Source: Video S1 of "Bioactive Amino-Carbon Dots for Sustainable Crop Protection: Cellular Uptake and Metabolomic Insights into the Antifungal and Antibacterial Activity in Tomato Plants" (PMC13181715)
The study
The authors make amino-functionalized carbon dots (CDs-NH2), nanoparticles under 10 nm with intrinsic green fluorescence, and test how they interact with plant cells, the grey mould fungus Botrytis cinerea and a bacterial pathogen of tomato.

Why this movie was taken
It belongs to the microscopy of CDs-NH2 with B. cinerea grown in vitro. Living fungal material (the paper refers to hyphae and conidia) was mounted in 50% glycerol with CDs-NH2 at 0.5 mg/mL and imaged by confocal microscopy (488 nm excitation, 490–533 nm detection, 40× objective). Green is the carbon dots' own fluorescence; no other dye is mentioned for this movie. Untreated fungus showed no autofluorescence in this range. Single panel; scale bar 20 µm. The supporting information list describes a time-lapse, but no clock is printed and the frame interval is not given. Still images in the study were maximum projections of about 15 slices (about 8 µm); whether the movie frames are too is not stated.

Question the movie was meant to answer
Where is the carbon dot fluorescence in and around the fungal cells, and does its distribution or brightness change over time?

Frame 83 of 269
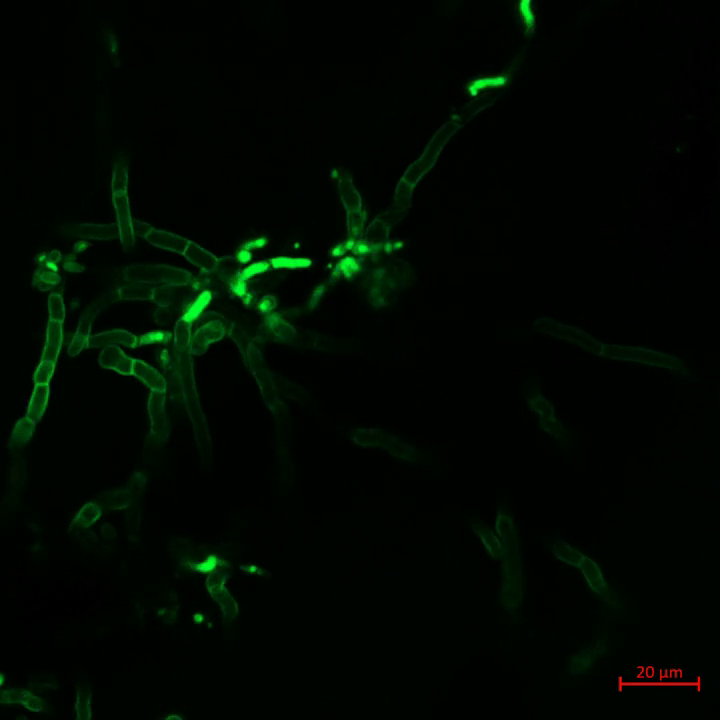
The system is a mycelium of *Botrytis cinerea*: branching tubes about 4 µm wide, divided by septa into compartments. Each compartment is bounded by a plasma membrane inside a wall of chitin, glucans and glycoproteins. Septal pores normally let cytoplasm pass between compartments, and in related fungi they are plugged within seconds when a neighbour is ruptured (PMC5656841). The experiment asks whether the carbon dots stay at this boundary or cross it, and whether that changes with time.

The mycelium has been loading with CDs-NH2 up to this point. The recording opens almost dark; walls and a faint medium signal then rise together, and the medium and the dense hyphal cluster at the left edge level off by about frame 50. Dots reaching and coating the fungus is the likeliest cause, although a drifting focal plane or a detection change could contribute. Most compartments now carry dots along walls and septa around much dimmer interiors, probably because their amines bind acidic groups there; wall and membrane cannot be separated at this resolution.

A minority of compartments, mostly near the hub, are filled with intense signal, and some end sharply beside dim neighbours. They may have lost membrane integrity, with septa confining the dots, but greater uptake by living cells is possible and no viability dye is present. Hyphae that fade along their length suggest a thin optical section.

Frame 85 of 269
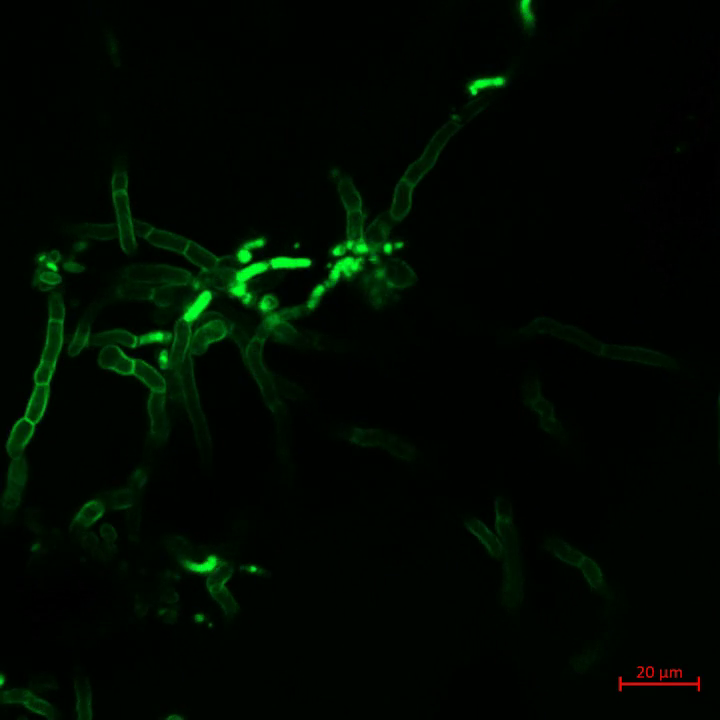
The fungus itself has probably not changed here: the optical section has moved to another depth between two consecutive time-lapse images. Compartments at the far end of the long septate hypha at the colony's left edge sharpen into walls and a septum, while other hyphae fade at the same moment. Growth or uptake of CDs-NH2 would not switch so many separate cells in opposite directions at once. This strengthens the earlier suspicion of a thin section, and means that brightness differences between these frames cannot be read as kinetics.

The new depth does add anatomy. The newly sharp compartments have the same labelled boundary and dim interior, so boundary binding is widespread through the mycelium. The brightest compartments near the hub stay filled, which suggests that the dots occupy their interiors rather than only a wall seen face-on. A beaded chain of intense signal now links the hub to the neighbouring cluster, possibly broken-up or shrunken cytoplasm in a damaged hypha, though a row of small cells or aggregated dots could look alike.

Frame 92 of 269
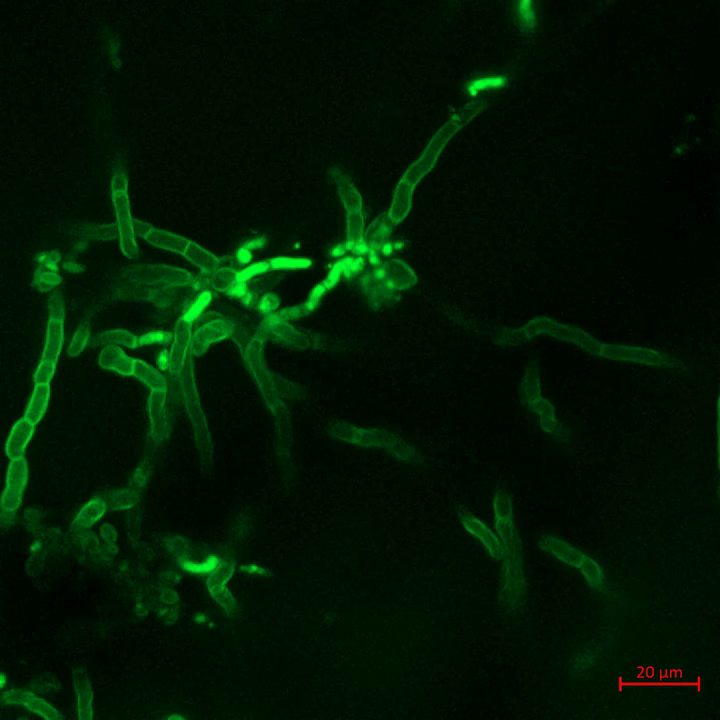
No compartment has clearly changed its CDs-NH2 content: the whole mycelium brightens together, and so does the cell-free medium. Uptake would not raise the medium as well, so a change in detection or a thicker optical section is the likelier cause, combined with a further depth shift. The greyer interiors of the boundary-labelled hyphae may then be light from the walls above and below. Slow entry of dots could be hidden beneath this, but cannot be separated from it here.

The pattern between compartments is more informative. The filled cells near the hub still stop sharply at their dim neighbours, and no boundary-labelled compartment has become filled. Whatever lets dots in is therefore not visibly spreading through the septa over this interval. A rounded cell at the hub and clustered small cells at the lower end of the colony now show labelled outlines, extending boundary binding beyond the tubular hyphae; they may be spores, or hyphae seen end-on. Hyphal ends show no clear growth.

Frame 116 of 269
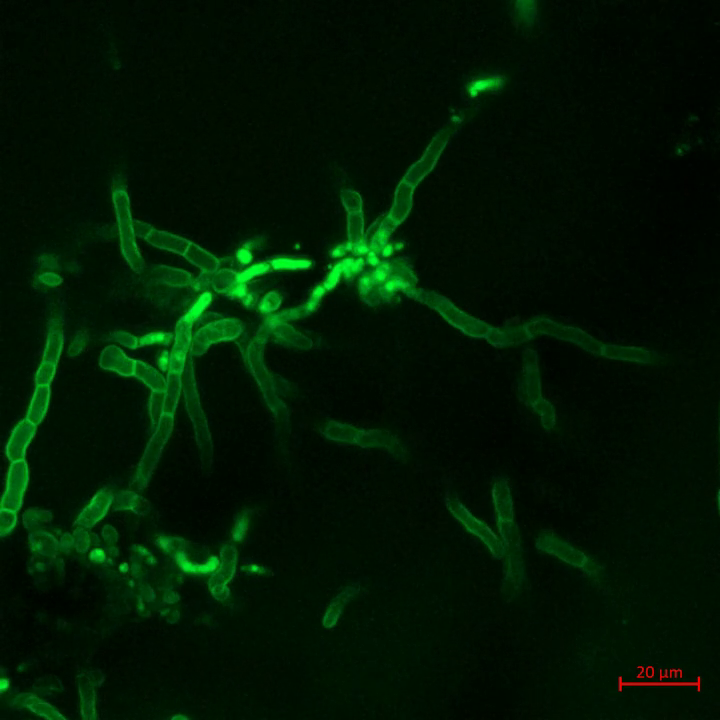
The mycelium still shows no growth or clear uptake of CDs-NH2; the section is moving steadily through it. A hypha running from the bright cluster to the hypha on its far side, and a septate one below a filled compartment at the hub, emerge first as haze and then as sharp walls and septa, while other segments fade. Tip growth would instead add length at an apex. Many seemingly isolated pieces are therefore probably stretches of longer hyphae crossing the plane.

The newly exposed hypha tests the septum idea: its filled compartment ends abruptly, and the chain beyond is mainly boundary-labelled. The nearest compartments do contain brighter patches, which could be limited internal dots or overlapping wall. Among the small oval cells at the colony's lower end, at least one is now filled and others are only outlined, so uneven loading probably extends to them, though the filled one may simply have come into focus.

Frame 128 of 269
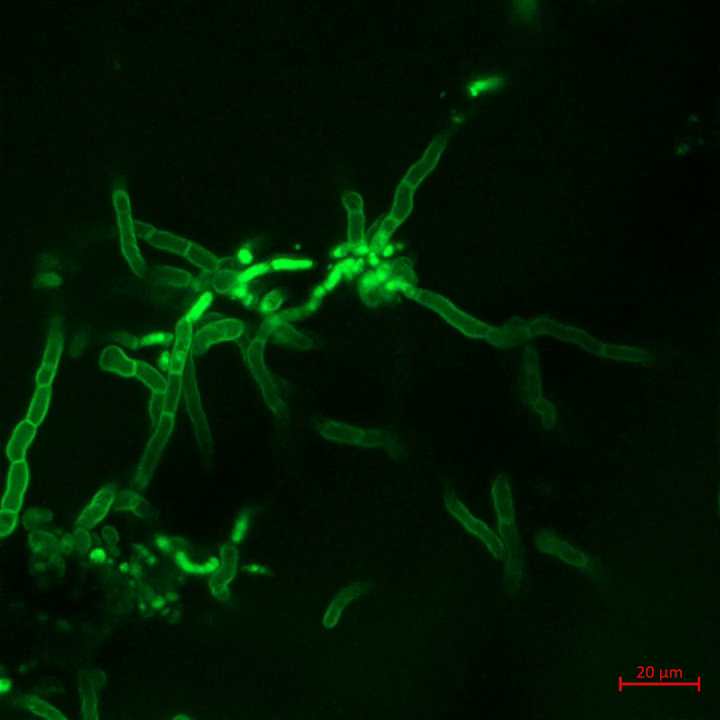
The mycelium holds a steady pattern over this interval: CDs-NH2 stay on the walls and septa of most compartments, and no outlined compartment becomes filled. The filled compartment below the hub still ends abruptly, and the patches in its nearest neighbours have not clearly spread. The dots are therefore not visibly advancing through the septa, although without a frame interval this sets no rate.

The plane is still drifting slightly: the rounded end of a short branch beside the bright cluster sharpens while an isolated cell at the left blurs. Among the small cells at the colony's lower end, the filled oval stays filled beside outlined neighbours, which makes truly uneven loading somewhat more likely. Several compact bodies next to it gradually brighten, mostly smaller than the outlined cells. They are probably loaded fragments, shrunken cells or dot aggregates entering focus, but local accumulation of dots cannot be excluded.

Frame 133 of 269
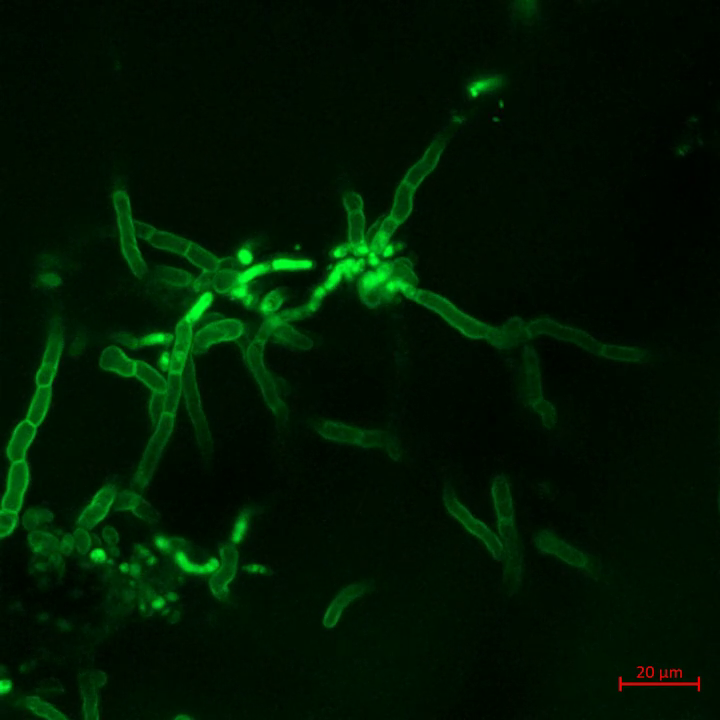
The mycelium keeps its CDs-NH2 where they were: the filled compartments stay filled, the outlined ones stay dim inside, and no hyphal tip clearly extends. The small changes fit continued drift in depth. At the far end of the isolated hypha below the bright cluster, haze that was already there resolves into a short, rounded bend, with a very faint strand above it. It is probably the end of another hypha lying partly over the isolated one, not new tip growth.

The drift also keeps a useful junction in view. Where the beaded chain runs into the outlined descending hypha, a curved cross-wall, probably a septum, closes the top of that hypha. The last stretch of the chain before it carries only moderate, blotchy signal, unlike the intense beads further up, so this septum is not yet holding back a bright, filled cell.

Two tiny bright specks appear beside the isolated filled fragment beyond the long upper hypha. They are probably loose dot aggregates or debris drifting in the medium, rather than material visibly released by a cell.

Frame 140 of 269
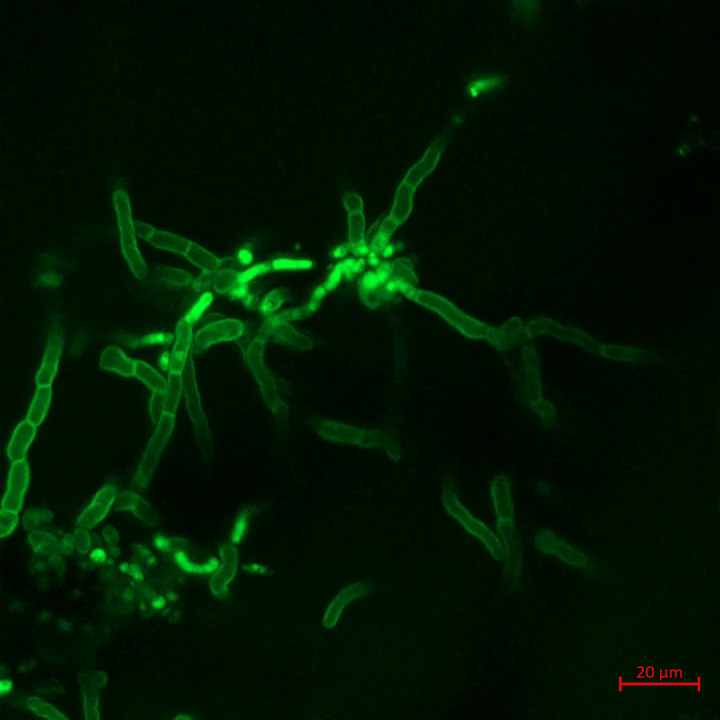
The mycelium holds its CDs-NH2 pattern. Filled compartments stay filled beside dim neighbours, including at the septum below the hub, and outlined hyphae and ovals gain no clear internal signal.

The visible change is among the compact bodies beside the filled oval cell at the colony's lower end. A bright spot keeps its place, while the dim, rounded body next to it becomes bright and elongated in one time step; the outlined ovals around them stay the same. This fits a small cell taking in dots and binding them, as after a failing membrane, so local accumulation remains open as a cause of the earlier brightening. A loaded fragment turning or coming into focus could look the same, because the body had been growing slowly brighter beforehand. The specks near the isolated filled fragment vanish, probably by drifting out of the section.

A faint strand below the bright cluster is slightly clearer and leads to the rounded bend beside the isolated hypha, probably one out-of-focus hypha that ends there.

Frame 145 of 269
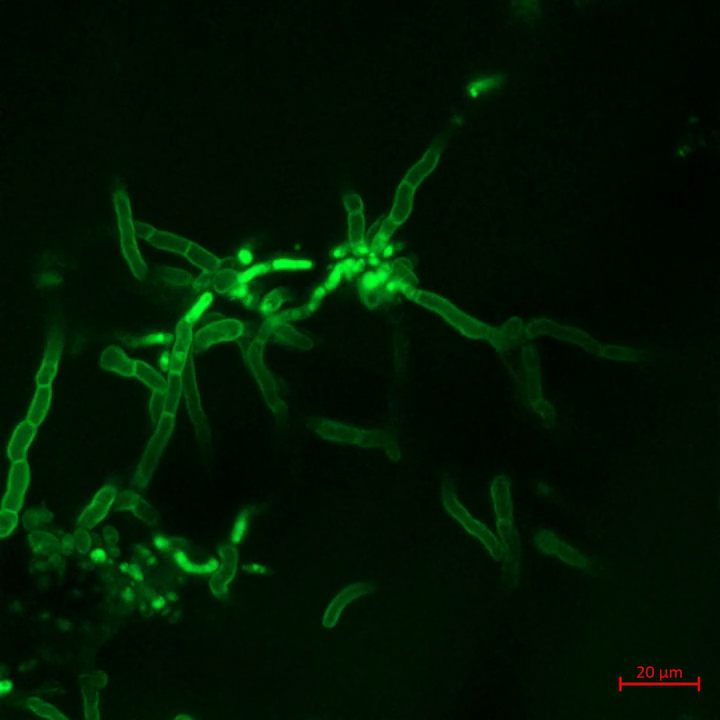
The hyphae keep the same division between cells filled with CDs-NH2 and cells labelled mainly at their boundaries: no dim hyphal compartment fills and no tip clearly advances. Loading does seem to continue among the compact bodies at the colony's lower end, where one that was a dim haze becomes clearly bright within this step while the outlined ovals nearby do not change. It may be a small cell letting dots in, or a loaded body reaching the focal plane.

The bright patch in a compartment just below the filled one at the hub holds its place instead of evening out along the cell. Free particles under 10 nm would probably mix through a compartment this short within seconds to minutes. If the patch is internal, its dots are therefore probably bound, clumped or enclosed, perhaps in a vacuole; a labelled body lying over the hypha could look the same, and the unknown frame interval limits this argument.

At the far branch point beyond the bright cluster, a faint line becomes clearer beside the descending branch. It is probably the edge of another hypha entering the focal plane, since new growth would extend from a tip.

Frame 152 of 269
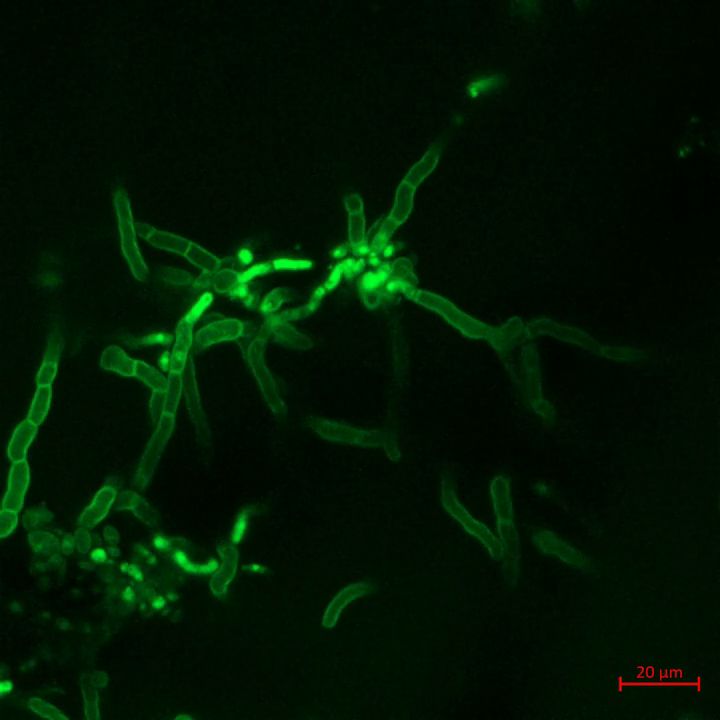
The mycelium shows no new entry, spread or loss of CDs-NH2 in its hyphae over this interval. The filled compartments at the hub remain filled, their neighbours keep labelled walls and septa around dim interiors, and the bright patch below the hub stays in place. Boundary labelling has probably reached a near-steady state. That could mean tightly held dots or a balance between binding and release, which a steady image cannot distinguish. The lack of obvious fading also gives no sign of strong bleaching or wash-off here, although small losses would be hidden by the focus drift.

The faint strand below the bright cluster is slightly clearer and is continuous with the rounded bend beside the isolated hypha, while that hypha's own walls soften. The two move oppositely in focus, so they are probably separate hyphae at different depths that overlap here. The strand emerges along its length without an advancing tip, so it is not a new outgrowth.

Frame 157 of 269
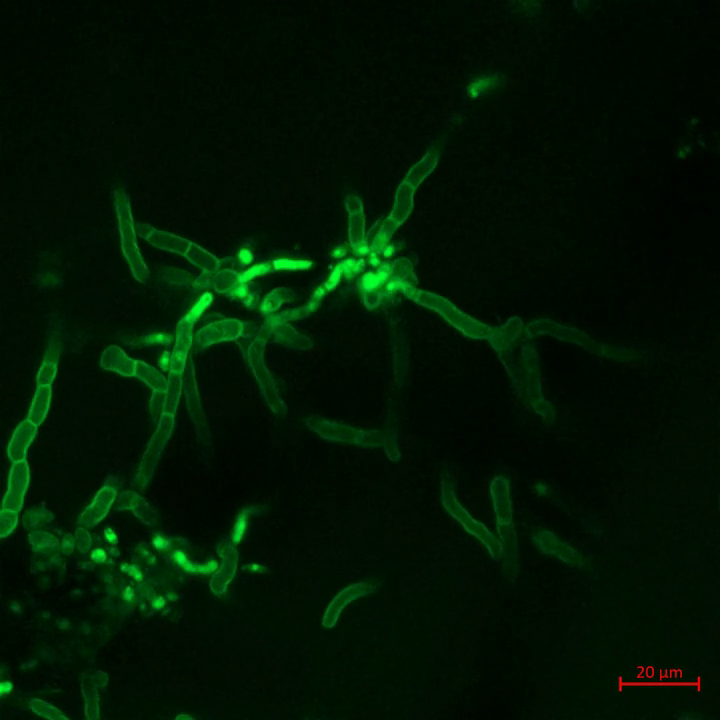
One small cell at the colony's lower end appears to have let CDs-NH2 in. At frame 152 it is an outlined oval with a dim interior; by frame 157 its position is occupied by intense, slightly patchy signal, while the outlined cells and the filled oval beside it stay nearly unchanged. A focus shift should have altered those neighbours too, so the likeliest cause is an abrupt loss of membrane integrity, after which dots enter and bind proteins and nucleic acids. Such binding would explain an interior far brighter than the medium. A loose bright body drifting over the cell could look similar, and without a viability dye death is not shown.

If this is entry, it qualifies the near-steady state suggested earlier: boundary labelling is stable, but individual cells can still switch to filled. It would also make uneven loading partly a matter of when each cell's barrier fails. The hyphae show no comparable filling.

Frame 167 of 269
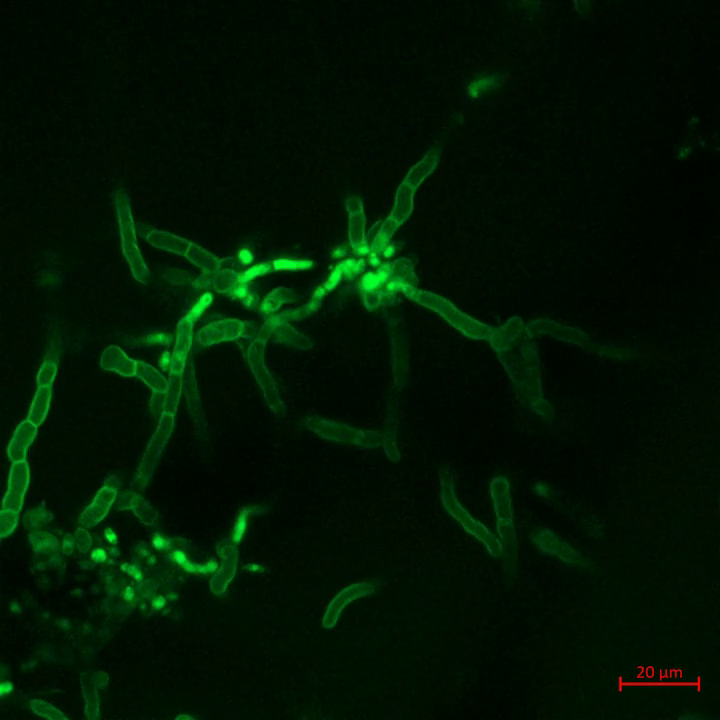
The small cell at the colony's lower end that appeared to fill with CDs-NH2 by frame 157 stays bright, still patchy and in place among its outlined neighbours. This modestly favours lasting entry and binding inside the cell over a loose body drifting past, although a body stuck to its surface would also persist. No other cell clearly fills, so if this was entry, it was an isolated event rather than a wave through the colony.

The filled compartment below the hub changes slightly late in the interval: its lower part dims and its walls show as edges, while its rounded end stays bright. The compartment beyond the septum does not brighten in return, so passage of dots into it is not supported. The two descending branches at the far junction also blur together, so a further shift in depth is the likelier cause. Bleaching, or some loss or shrinkage of the contents, could contribute.

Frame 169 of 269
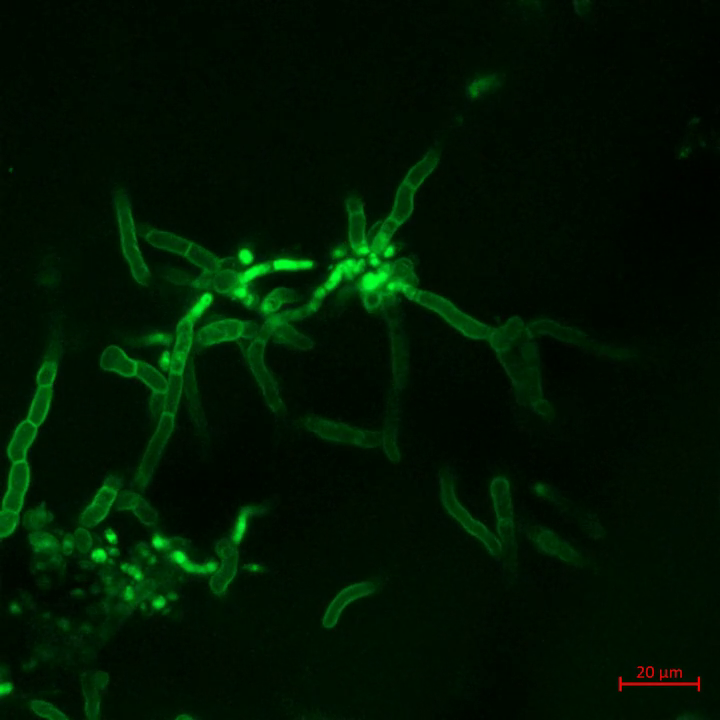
The mycelium shows no clear entry, spread or loss of CDs-NH2 over this one time step. Outlined compartments keep labelled walls and septa around dim interiors, the filled cells at the hub and at the colony's lower end stay filled, and no tip advances.

The change below the hub continues the earlier trend. In the filled compartment there, the lower part dims by about a tenth while the rounded end stays bright; the patches in the compartment beyond the septum are almost unchanged. Dots draining from one into the other should have brightened the second, so transfer through the septum remains unsupported. A filled compartment on a nearby hypha at the same hub has been blurring and fading too, so a small shift in depth is the likeliest cause. The patchiness beyond the septum may mean that dots inside are bound or enclosed unevenly around vacuoles, but labelled material lying over the hypha could look the same.

The small round cell beside the oval that filled at frame 157 is slightly brighter, too little to call entry.

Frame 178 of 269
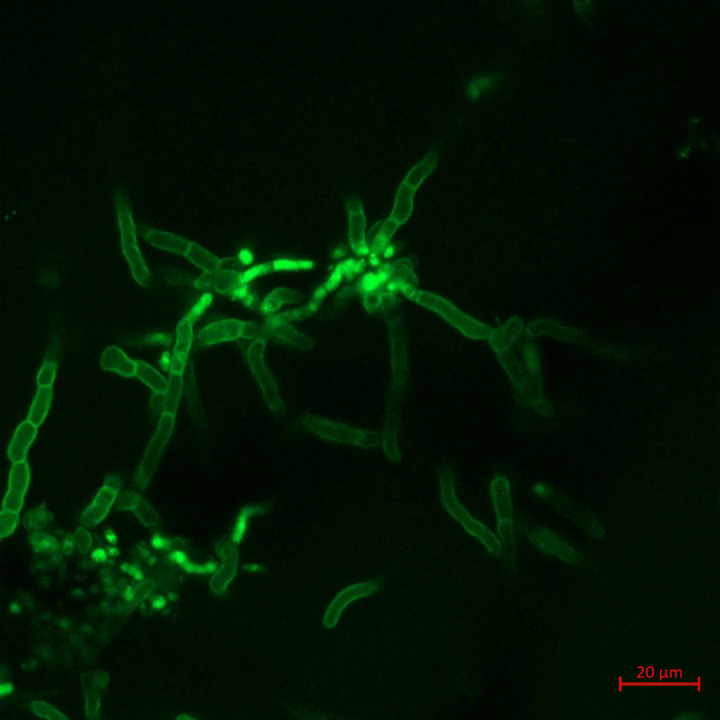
Two cells appear to gain CDs-NH2 inside in this interval. By frame 175 the uppermost part of one descending branch at the far junction, a plain grey stretch until then, stands out as a bright block inside the branch outline, with a sharp lower edge. The small round cell beside the oval that filled earlier also turns bright. Outlined hyphae and ovals next to both hardly change, which favours local entry after a barrier fails, with a septum perhaps limiting the first. A filled cell drifting into focus is a real alternative for the hyphal one, because the far branches are changing depth.

The rest of the network mostly shows new depths. The two descending branches, blurred together before, begin to separate, while the end of the neighbouring side hypha fades. Beyond the paired hyphae, a hazy strand gains a rounded, outlined end, carrying boundary label as it sharpens, as expected of a cell already coated out of plane.

Below the hub, the lower part of the filled compartment dims further and the rounded end slightly. The next compartment does not brighten in return, so transfer through the septum stays unsupported. Focus is the likeliest cause, but some loss or retraction of contents is possible.

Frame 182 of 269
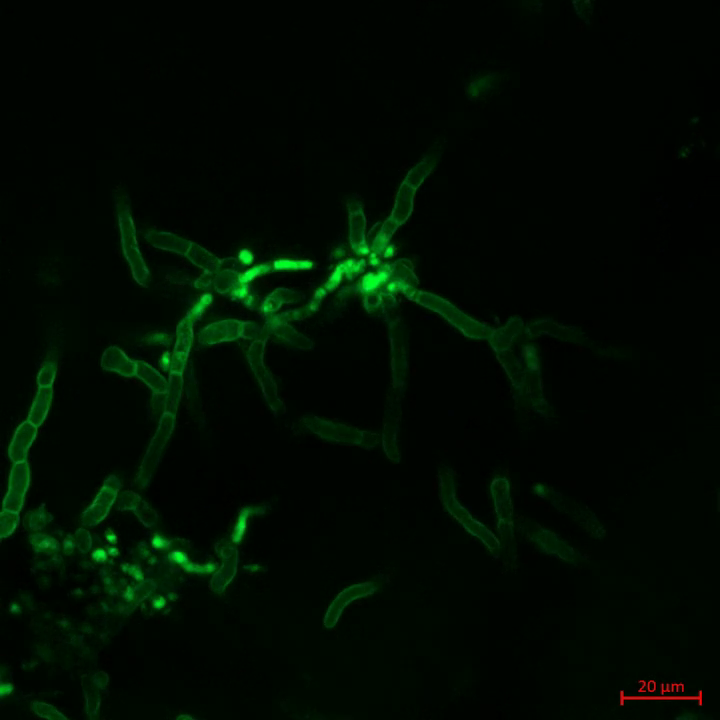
The mycelium has probably not lost CDs-NH2 here. Walls, septa, dim interiors and the cell-free medium all darken together, while every compartment keeps its place and outline. Release from the fungus should not darken the medium as well, and bleaching should be more gradual. The scale bar also jumps while the fungus stays put, so a change in acquisition or display, perhaps a new segment with an unknown time gap, is likelier, broadly reversing the brightening at frame 92.

The distribution of dots survives this change. The outlined compartments now have darker interiors against still distinct walls and septa, which supports the view that much of their earlier grey haze was not a growing internal pool. Filled cells at the hub and the colony's lower end remain far brighter than their neighbours, though display saturation could hide modest losses. Below the hub, the rounded end stays bright and the patches beyond remain local, so transfer through the septum is still unsupported.

